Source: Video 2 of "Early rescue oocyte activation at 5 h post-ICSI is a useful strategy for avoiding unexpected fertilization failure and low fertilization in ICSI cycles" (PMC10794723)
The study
The authors follow human MII oocytes by time-lapse imaging after a single spermatozoon is injected into each. They ask whether extrusion of the second polar body (Pb2) can be used to judge fertilization early, and test ionomycin activation of oocytes without Pb2 extrusion at 5 h.

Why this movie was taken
To illustrate dynamic monitoring of Pb2 extrusion from the cytoplasm, since polar body shape at a single static time point can be misread. Four oocytes are shown in a 2 x 2 layout, in greyscale; no stain or fluorescent marker is mentioned. The printed caption reads "Different pb2 extrusion patterns monitored by time lapse"; a pattern name for each panel is printed by the end. Oocytes were cultured in a Primo Vision system at 37°C, with images every 5 min. No clock or scale bar is visible in the frames supplied; playback may repeat or hold frames. Ionomycin treatment of these four oocytes is not stated.

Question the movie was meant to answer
In each oocyte, does anything leave the cytoplasm after ICSI, and if so where, when and in what form?

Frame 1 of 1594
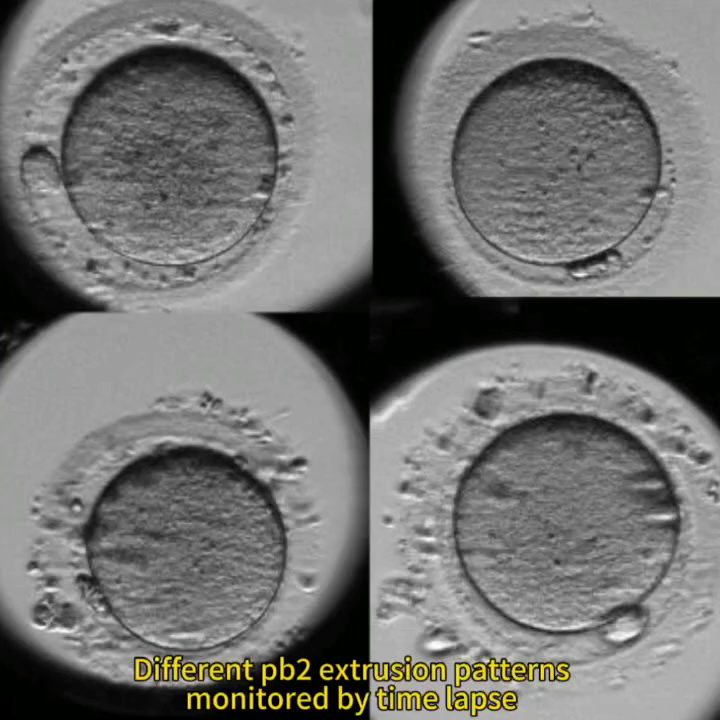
Each of these four cells is a human egg held at metaphase II, with a sperm already placed in its cytoplasm by ICSI. A zona pellucida surrounds each egg, with a perivitelline space between them. In a responding egg, sperm PLCζ is known to trigger calcium oscillations that destroy cyclin B and securin. Sister chromatids then separate on a spindle anchored at the cortex, and an actomyosin ring pinches one set into a small second polar body (Pb2). The movie asks whether, where and in what form each egg does this.

For now all four eggs look undivided: each is rounded, with granular cytoplasm, no clear cortical bulge or cleavage furrow, and no visible pronuclei. Material already lies beside each one, probably the first polar body from meiosis I: an oval body in the upper-left egg's wide, debris-filled space, a flattened, irregular one in the upper-right, a granular cluster in the lower-left, and a rounded body against the lower-right egg's surface. A single image cannot prove their origin; fragments of a first polar body could pass for two, which is why the moment of emergence matters. The unstained spindle and sperm cannot be identified, so activation cannot yet be judged.

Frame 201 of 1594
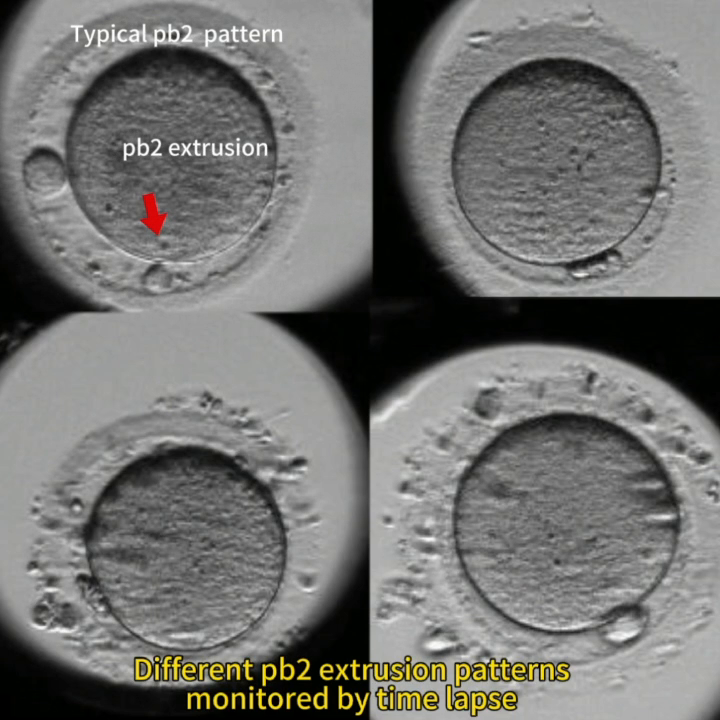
The upper-left egg has resumed meiosis II and is extruding its second polar body. The cortex, smooth at first, flattens and brightens, then gives rise to a small, irregular clear protrusion. This becomes a rounded body with its own outline in the perivitelline space, still touching the egg. Underneath, anaphase is probably pushing one chromatid set into the bulge while an actomyosin ring narrows its neck; neither is visible here, nor is it clear that the neck has closed. The pictures run forward without repeats, so the uneven emergence is probably the soft body changing shape and tilt. The egg itself draws in by about 2% of its radius over the same period, as if its cortex contracts around activation.

The older body, about a quarter-turn away, stays separate throughout and only becomes rounder, which supports its being the first polar body. Spindle imaging before ICSI finds most spindles within 30° of the first polar body but a minority 60° or more away (PMC11645447), so the distance between the two is unusual but not abnormal. No pronuclei are clear yet.

The other three eggs are unchanged, held on still images, so they say nothing yet about failed activation.

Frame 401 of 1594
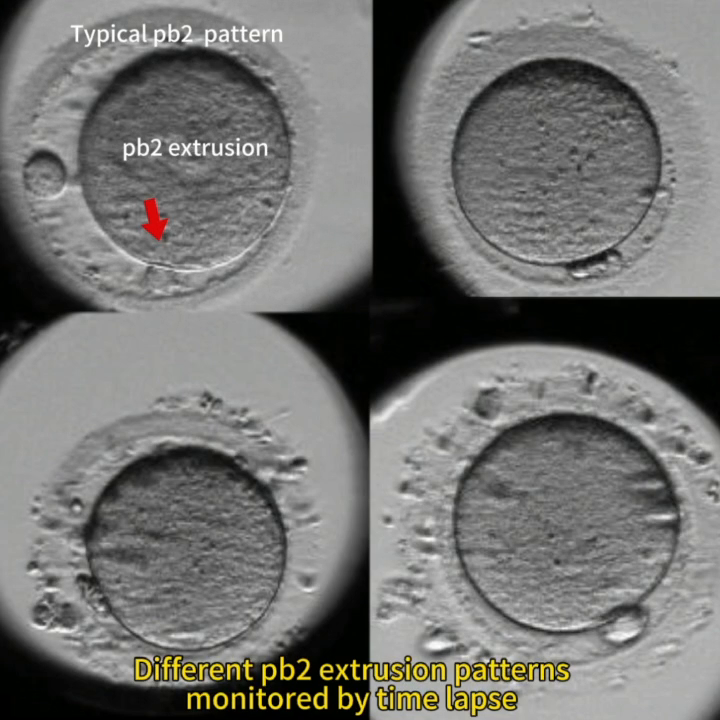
The upper-left egg has finished the visible part of Pb2 extrusion and is building pronuclei. Pb2 stays where it emerged and is not drawn back into the cytoplasm, which favours a completed division over a transient bulge, although abscission itself cannot be seen. It loses its crisp round outline and looks flatter and fainter by the end. The egg has shifted within its zona, away from the first polar body, so Pb2 may be pressed or tilted out of focus rather than degenerating. This is why a single late image could miss it.

Faint smooth patches appear near the egg's centre early in the interval and enlarge. About two-thirds of the way through, a larger rounded area under the label lies next to a smaller patch holding dark granules, probably nucleolar precursor bodies. Two abutting pronuclei would fit, as nuclear envelopes are known to form around both the maternal and the sperm chromatin after meiosis II. The label overlies them, so the count stays provisional.

The other three eggs still show unchanged, held images.

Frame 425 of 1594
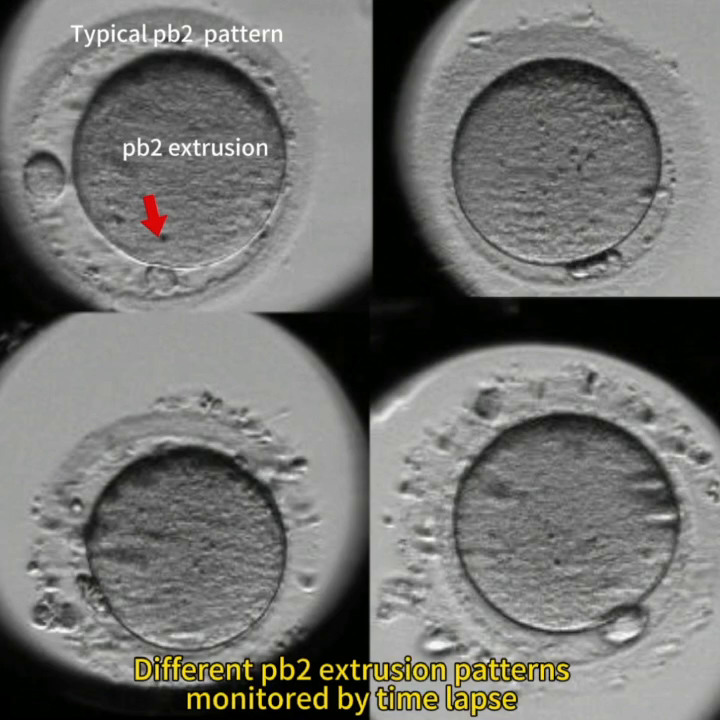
The upper-left egg now probably loses its pronuclei, the step that takes a zygote into its first mitosis. The smooth central area still has a curved rim at the start, fades over a few successive pictures, and leaves evenly granular cytoplasm. Egg outline and surroundings drift only slightly and nothing jumps, so a change of time point or a large refocus is unlikely. Rising CDK1 activity is known to take the nuclear envelopes apart, mixing their contents with the cytoplasm and freeing the chromosomes for the first spindle. In timed cohorts, pronuclei fade about 24 h after ICSI in embryos that are later used (PMC10310608), so this sequence has probably run through most of the first day.

Pb2 stays outside the cytoplasm and reads clearly again as a small rounded body between egg surface and zona. It sharpens at the same site with no new furrow, so this is not a second extrusion. Its recovered outline argues against degeneration and fits a soft body that was pressed or tilted while the egg shifted; the egg has now moved partly back toward the first polar body.

The other three eggs remain held images.

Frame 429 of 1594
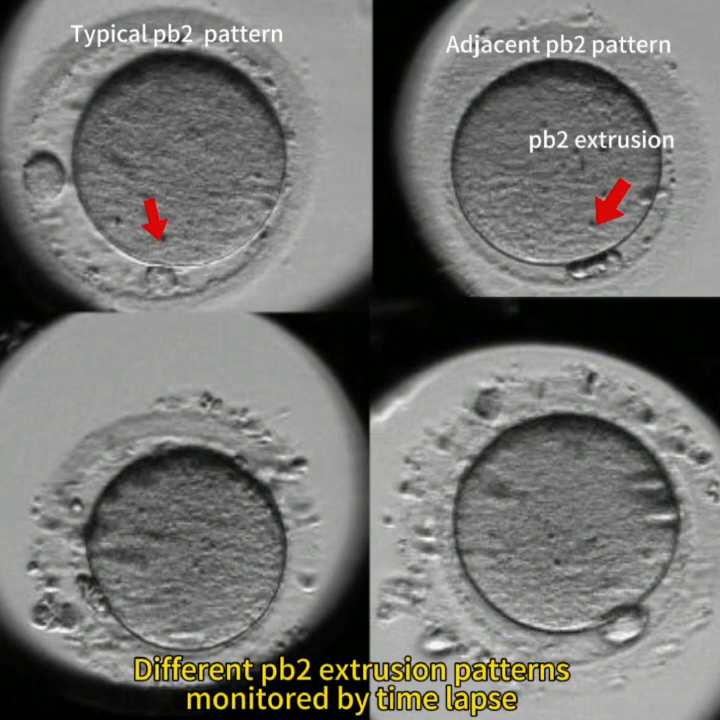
The upper-right egg has not visibly begun extruding its second polar body; what changes is that the authors now mark where to expect it. Their arrow and "Adjacent pb2 pattern" label point to the cortex beside the flattened, irregular body, which is probably the first polar body. That body keeps its shape, and the cortex next to it shows no new bulge or furrow. The slight change in cytoplasmic grain is too small to read as a response.

The site makes sense: the meiosis II spindle forms where meiosis I ended, and spindle imaging finds it directly under the first polar body in about 40% of human eggs (PMC11645447). If the first polar body has not drifted, the second should emerge right next to it. A new body there could easily pass for a fragment of the old one, so only seeing it emerge would settle the matter.

The upper-left egg keeps its Pb2. With the label gone, its centre is evenly granular, as expected once the pronuclei have broken down, and no cleavage furrow has appeared. The lower eggs are unchanged.

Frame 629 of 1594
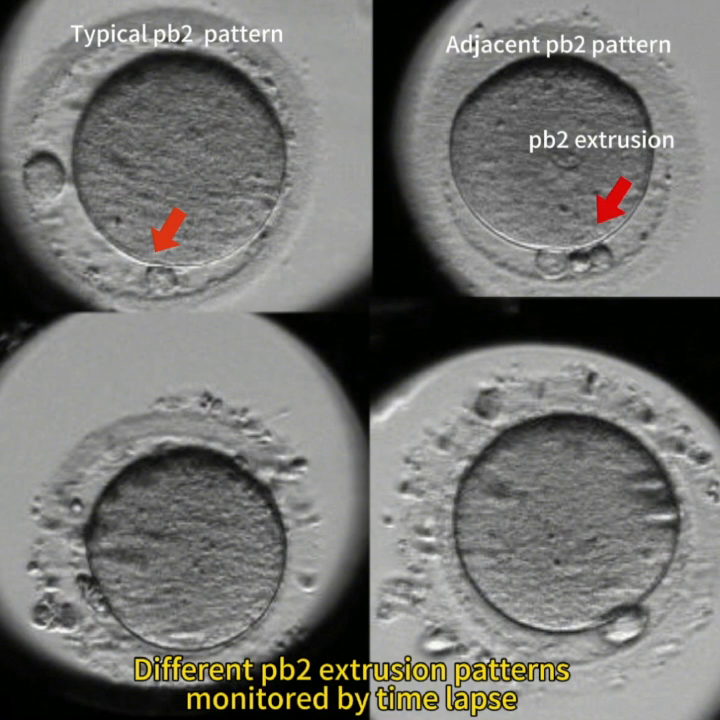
The upper-right egg now completes meiosis II visibly, extruding its second polar body right beside the first. The cortex is smooth at first, then raises a low, clear bulge against one end of the older body. This rounds up fairly quickly into a sharply outlined sphere, then changes little. Its emergence from a bare stretch of cortex supports Pb2 over a fragment of Pb1, and suggests the spindle stayed close to where meiosis I ended. Ring closure is not resolved.

The older body becomes more lobed, so by the end several small bodies sit in a row, and a single late image could pass for a fragmented first polar body.

The egg also draws back from the zona on this side and looks slightly smaller, probably through cortical contraction and fluid loss, as Pb2 holds little volume. A faint round outline appears near its centre at the end, possibly an early pronucleus, though the label partly covers it.

The other three eggs remain held images.

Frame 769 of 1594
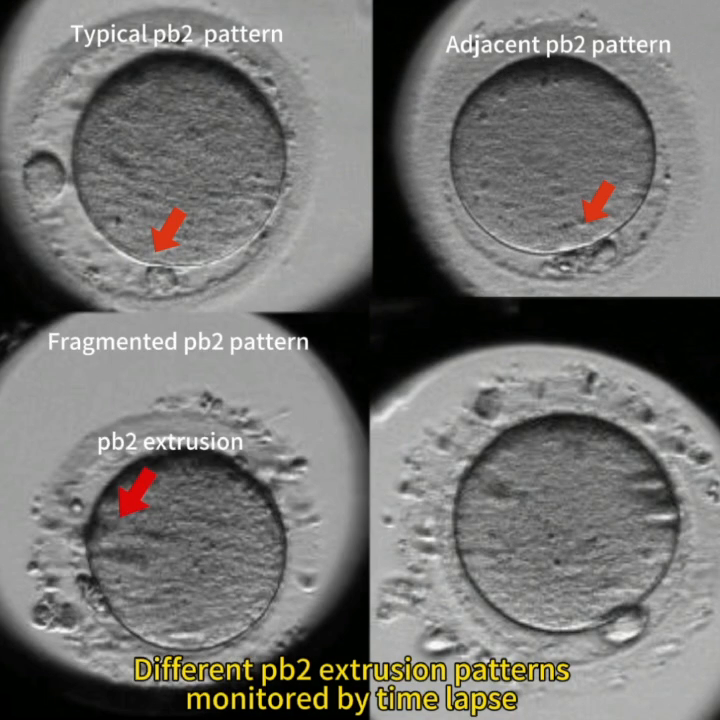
The upper-right egg passes through the pronuclear stage and then probably dissolves its pronuclei. The faint outline near its centre becomes one of two rounded, smoother areas that abut each other, partly behind the label, with dark spots gathered where they meet. These are probably the maternal and sperm pronuclei with nucleolar precursor bodies, a pattern that fits normal fertilization, though chromatin is not shown.

Pb2 changes meanwhile. The pale sphere splits into two pale lobes, then collapses into small irregular pieces, while the neighbouring lobes of the probable first polar body stay round for longer. That difference favours Pb2 fragmentation over a loss of focus; such fragmenting is known in human zygotes (PMC11989818). A late image would no longer identify Pb2.

Both pronuclear areas then fade between successive pictures, just before the label disappears. Zona and polar bodies hold their position, so this is probably envelope breakdown at entry into first mitosis rather than a cut. The egg rounds and its radius increases by about 2% at the same time, perhaps as the cortex is remodelled for division; no furrow follows.

The lower-left egg is now marked "Fragmented pb2 pattern", but its cortex at the arrow, away from the granular cluster, shows no bulge yet. The other two eggs are unchanged.

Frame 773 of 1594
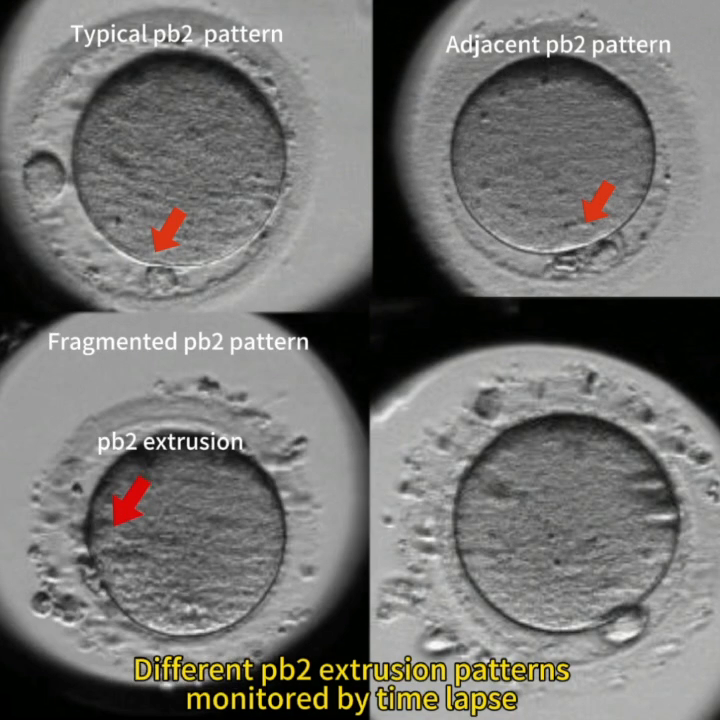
The lower-left egg has not yet put out a recognizable second polar body. At the marked cortex there is still no rounded bulge or furrow, so the "pb2 extrusion" label tells us where to look, not that division has happened.

What changes is the egg's position and texture. Its lower edge lifts, a clearer perivitelline gap opens beneath the upper zona, and the cytoplasm looks coarser near the lower cortex. The cortex might be contracting or the egg rolling, but the cells outside the zona shift and change sharpness too, so a new time point or focal plane is the simpler explanation.

The granular cluster, probably fragments of the first polar body, now shows as uneven lobes along the cortex, reaching closer to the marked site. New material emerging there cannot be excluded, but lobes already present are not evidence of extrusion. If Pb2 later fragments here, the two could be hard to separate.

The other three eggs show no meaningful change.

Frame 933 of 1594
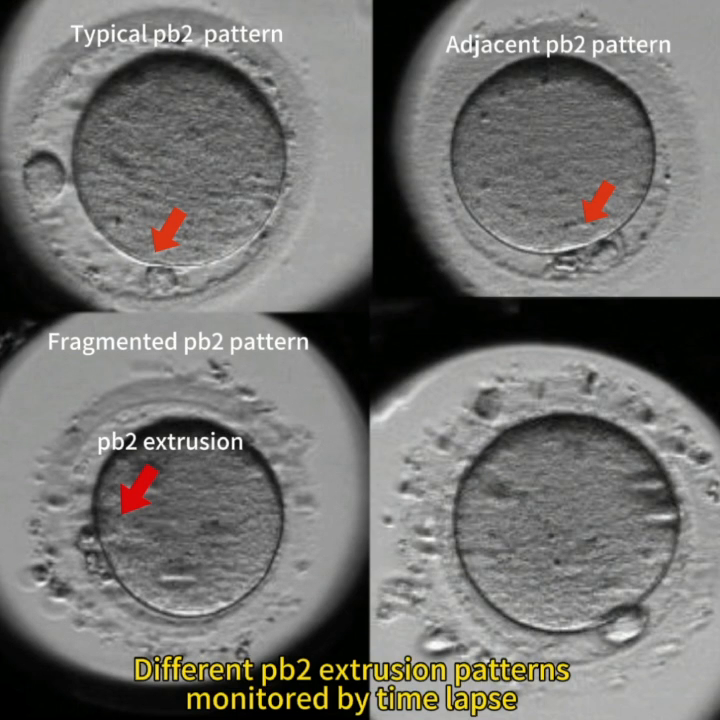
The lower-left egg is probably extruding its second polar body now, as small lobes rather than one sphere. The cortex beside the arrow, smooth at first, becomes slightly angular late in the interval, with a shallow shoulder above the lobed cluster. The egg then looks rounder again, and a distinct lobe sits at the top of the cluster, nearer the marked site. That order fits a brief cortical bulge being pinched off, but no clean furrow is resolved.

The cluster also grows more prominent and stands further off the egg, while the egg draws slightly inward and shifts within its zona. Contraction could account for this, but so could rolling that brings older first polar body fragments into view. If the new lobes are Pb2, its cytoplasm may be blebbing or splitting as it leaves, perhaps because the cortex around the ring is unstable. Counting fragments afterwards could not separate these possibilities.

The other three eggs remain held images.

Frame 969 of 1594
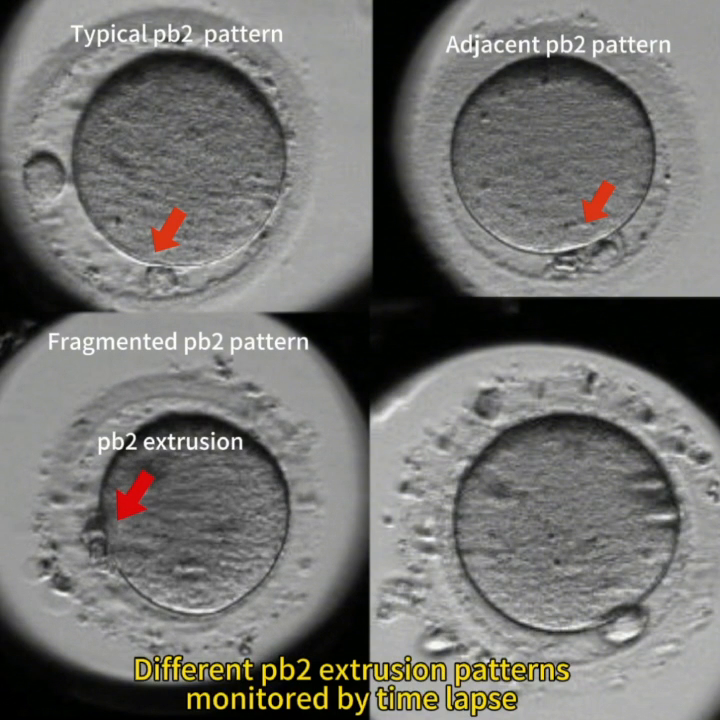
The lower-left egg is probably still extruding its second polar body as small, irregular lobes, and no single sphere forms. The lobe nearest the marked site gradually merges with a darker, tapering cap that runs up along the cortex, while the loose lobes below draw into a more compact stack. Cytoplasm may still be moving into this upper end as an actomyosin ring tightens, but I see no neck or furrow, and the lobes could simply be folding together or turning over one another.

The egg also moves slightly away from the zona on this side, and its cortex looks flatter beside the cluster. Local cortical tension could flatten it, as could the lobes pressing against the egg, or a slight roll. The cluster stays against the egg throughout, and nothing is clearly drawn back into the cytoplasm. That modestly favours persistent extruded material over a transient bulge, though older first polar body fragments remain mixed in.

The other three eggs remain held images.

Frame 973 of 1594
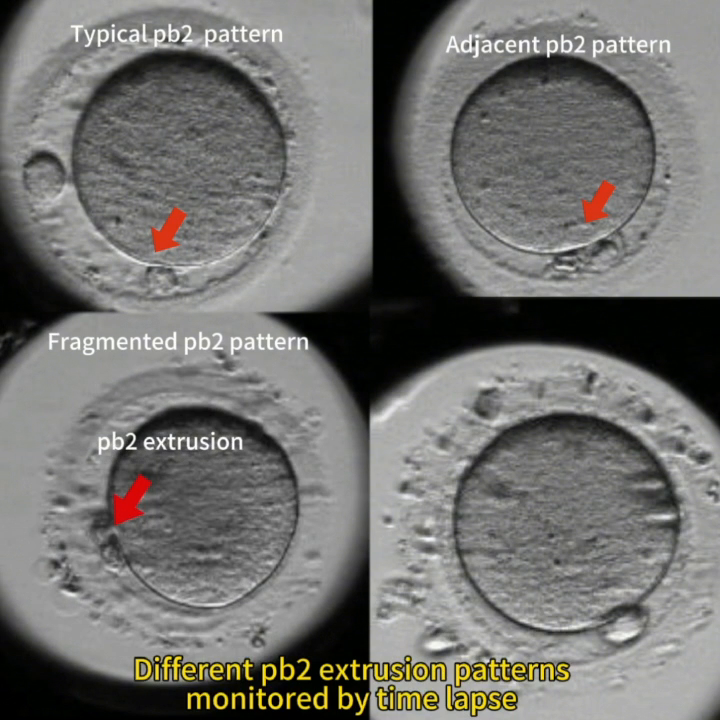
The lower-left egg still carries its putative second polar body as separate small pieces against the cortex. The dark cap at the marked site, which had seemed to merge with the lobe below, now looks fainter and less defined, and a small clear gap beside the arrow sets it apart from a lower pair of lobes. That weakens my reading that the pieces were merging. The gap could be a cleft between fragments, or the side of a constriction where they meet the egg, but I see no neck leading into the cytoplasm.

The egg, zona and outer debris all shift together and abruptly, so this is probably dish drift or a jump to another time point, not egg contraction. Relative to the egg, the lower lobes lie slightly further round the cortex, which a small roll or change of focus could explain. Extruded material persists, but this step adds no clear new emergence.

The other three eggs remain held images.

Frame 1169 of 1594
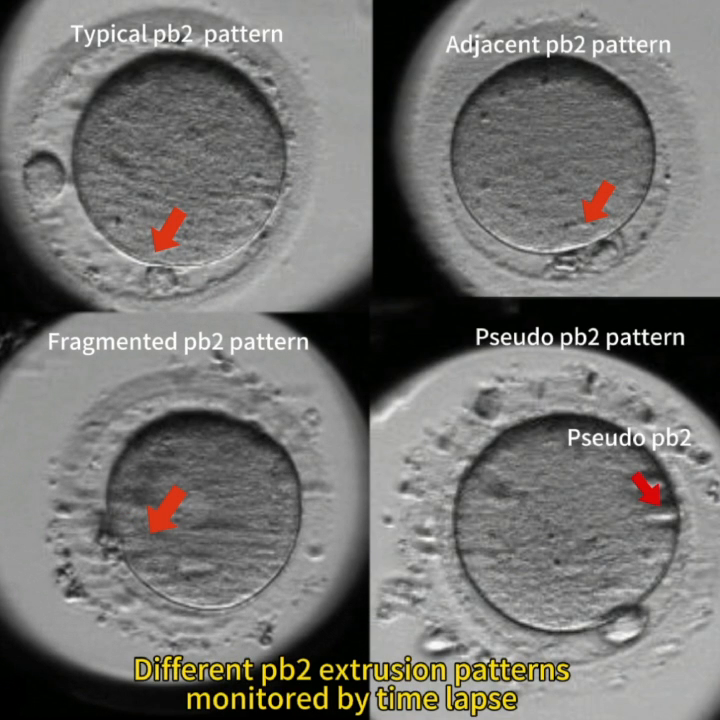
The lower-left egg has left meiosis, builds pronuclei and then probably begins to dissolve them. A faint rounded patch appears near its centre early in the interval, then sharpens into a clear outline with granules inside, probably nucleolar precursor bodies, and persists for most of the interval. Its shape often suggests a larger and a smaller area overlapping, so two pronuclei are possible but not resolved. This supports activation, and so makes it likelier that some of the lobes are Pb2, although a pronucleus can also form without Pb2 extrusion.

The lobes stay outside the cortex but crowd into a smaller, irregular cluster, so no piece can be singled out as Pb2.

At the end the granules and the crisp rim vanish from one picture to the next, leaving a pale, flat disc in the same place. The egg and its surroundings do not move, so this is probably the onset of envelope breakdown, not a cut. Time-lapse work describes the same order: nucleolar precursor bodies disappear, then the pronuclear membranes flatten (PMC4380896). The picture is then held.

The lower-right egg is now marked "Pseudo pb2". The arrowed cortex, well away from the probable first polar body, shows no protrusion yet, only a bright streak just inside it that has been there from the start. The authors' term suggests something that will not become a true polar body. The upper eggs remain held images.

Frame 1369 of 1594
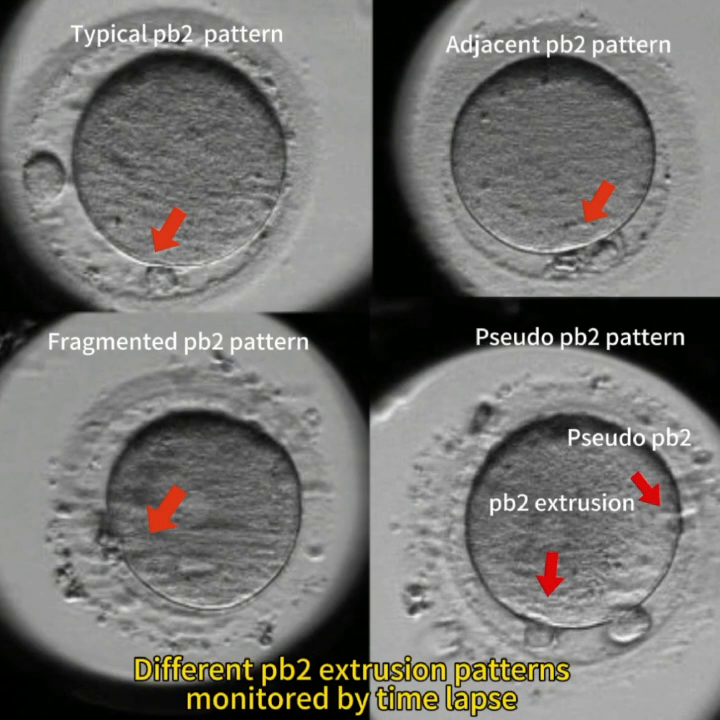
The lower-right egg is now extruding a true second polar body, at a site different from the "Pseudo pb2". The cortex beside the first polar body flattens, then a rounded outline appears just inside the egg margin there. Clear material next emerges further along the cortex and becomes a small, squarish body in the perivitelline space, separate from the first polar body. The authors' arrow follows this shift. The streak at the pseudo site and the first polar body stay nearly in place, so the egg is not simply turning in the plane of view. Pb2 probably starts on the face of the egg and reaches the margin as the egg rolls out of plane, or as the bulge slides along the cortex; abscission is not resolved.

At the pseudo site, the bright streak first lies just inside the cortex, then straddles it and reaches outward as the egg's radius falls by about 3%, but no rounded body forms. It may be the track of the ICSI needle, perhaps with a little displaced cytoplasm. Sperm chromatin near the cortex can also raise a cone that resembles a polar body, shown in mice (PMC2746308), but the streak's presence before any visible response makes that less likely.

The other three eggs remain held images.

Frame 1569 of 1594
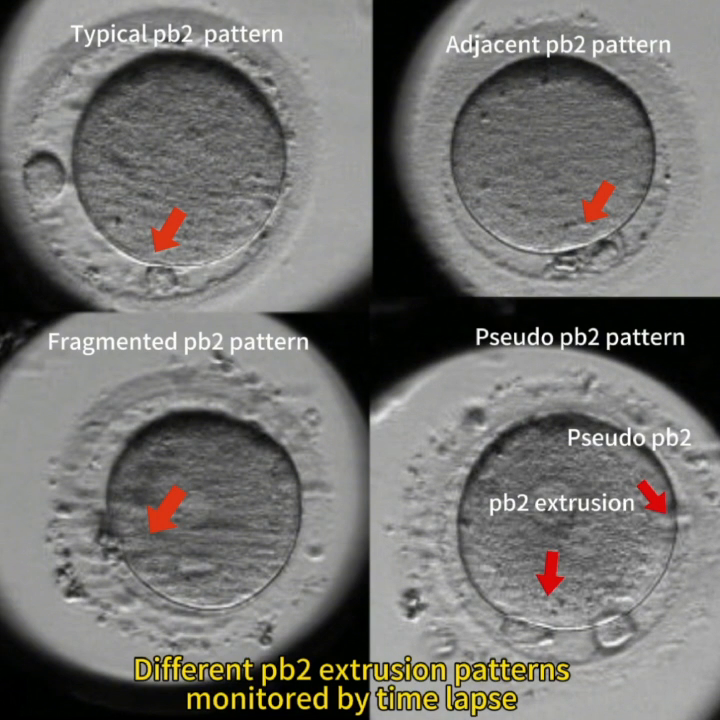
The lower-right egg keeps its second polar body and builds pronuclei. Pb2 first rounds into a small, clearly outlined body, then spreads into a wider, flatter one along the cortex. It stays outside the egg and a steady distance from the first polar body, which favours completed extrusion over a transient bulge. Pressure between egg and zona could flatten it, as could a slight turn or loss of cortical tension; the first polar body also becomes more angular. The egg recovers most of the radius it lost during extrusion.

Two smooth, rounded areas appear near the egg's centre and lie against each other for much of the interval, one partly under the label with dark granules along its edge, the other smaller and just beside it. They are probably two pronuclei, fitting a maternal and a sperm set, though chromatin is not shown. Late on, the whole dish shifts slightly; the larger area then stands out more clearly and the smaller one grows faint.

At the pseudo site, the streak persists, almost disappears just before that shift, then returns at much the same place, without rounding into a body. Its disappearance is therefore probably tilt or focus. In mice, sperm-induced cones regress by the time pronuclei form (PMC2746308), so a streak that outlasts pronuclear formation fits a needle track or trapped cytoplasm better.

The other three eggs remain held images.

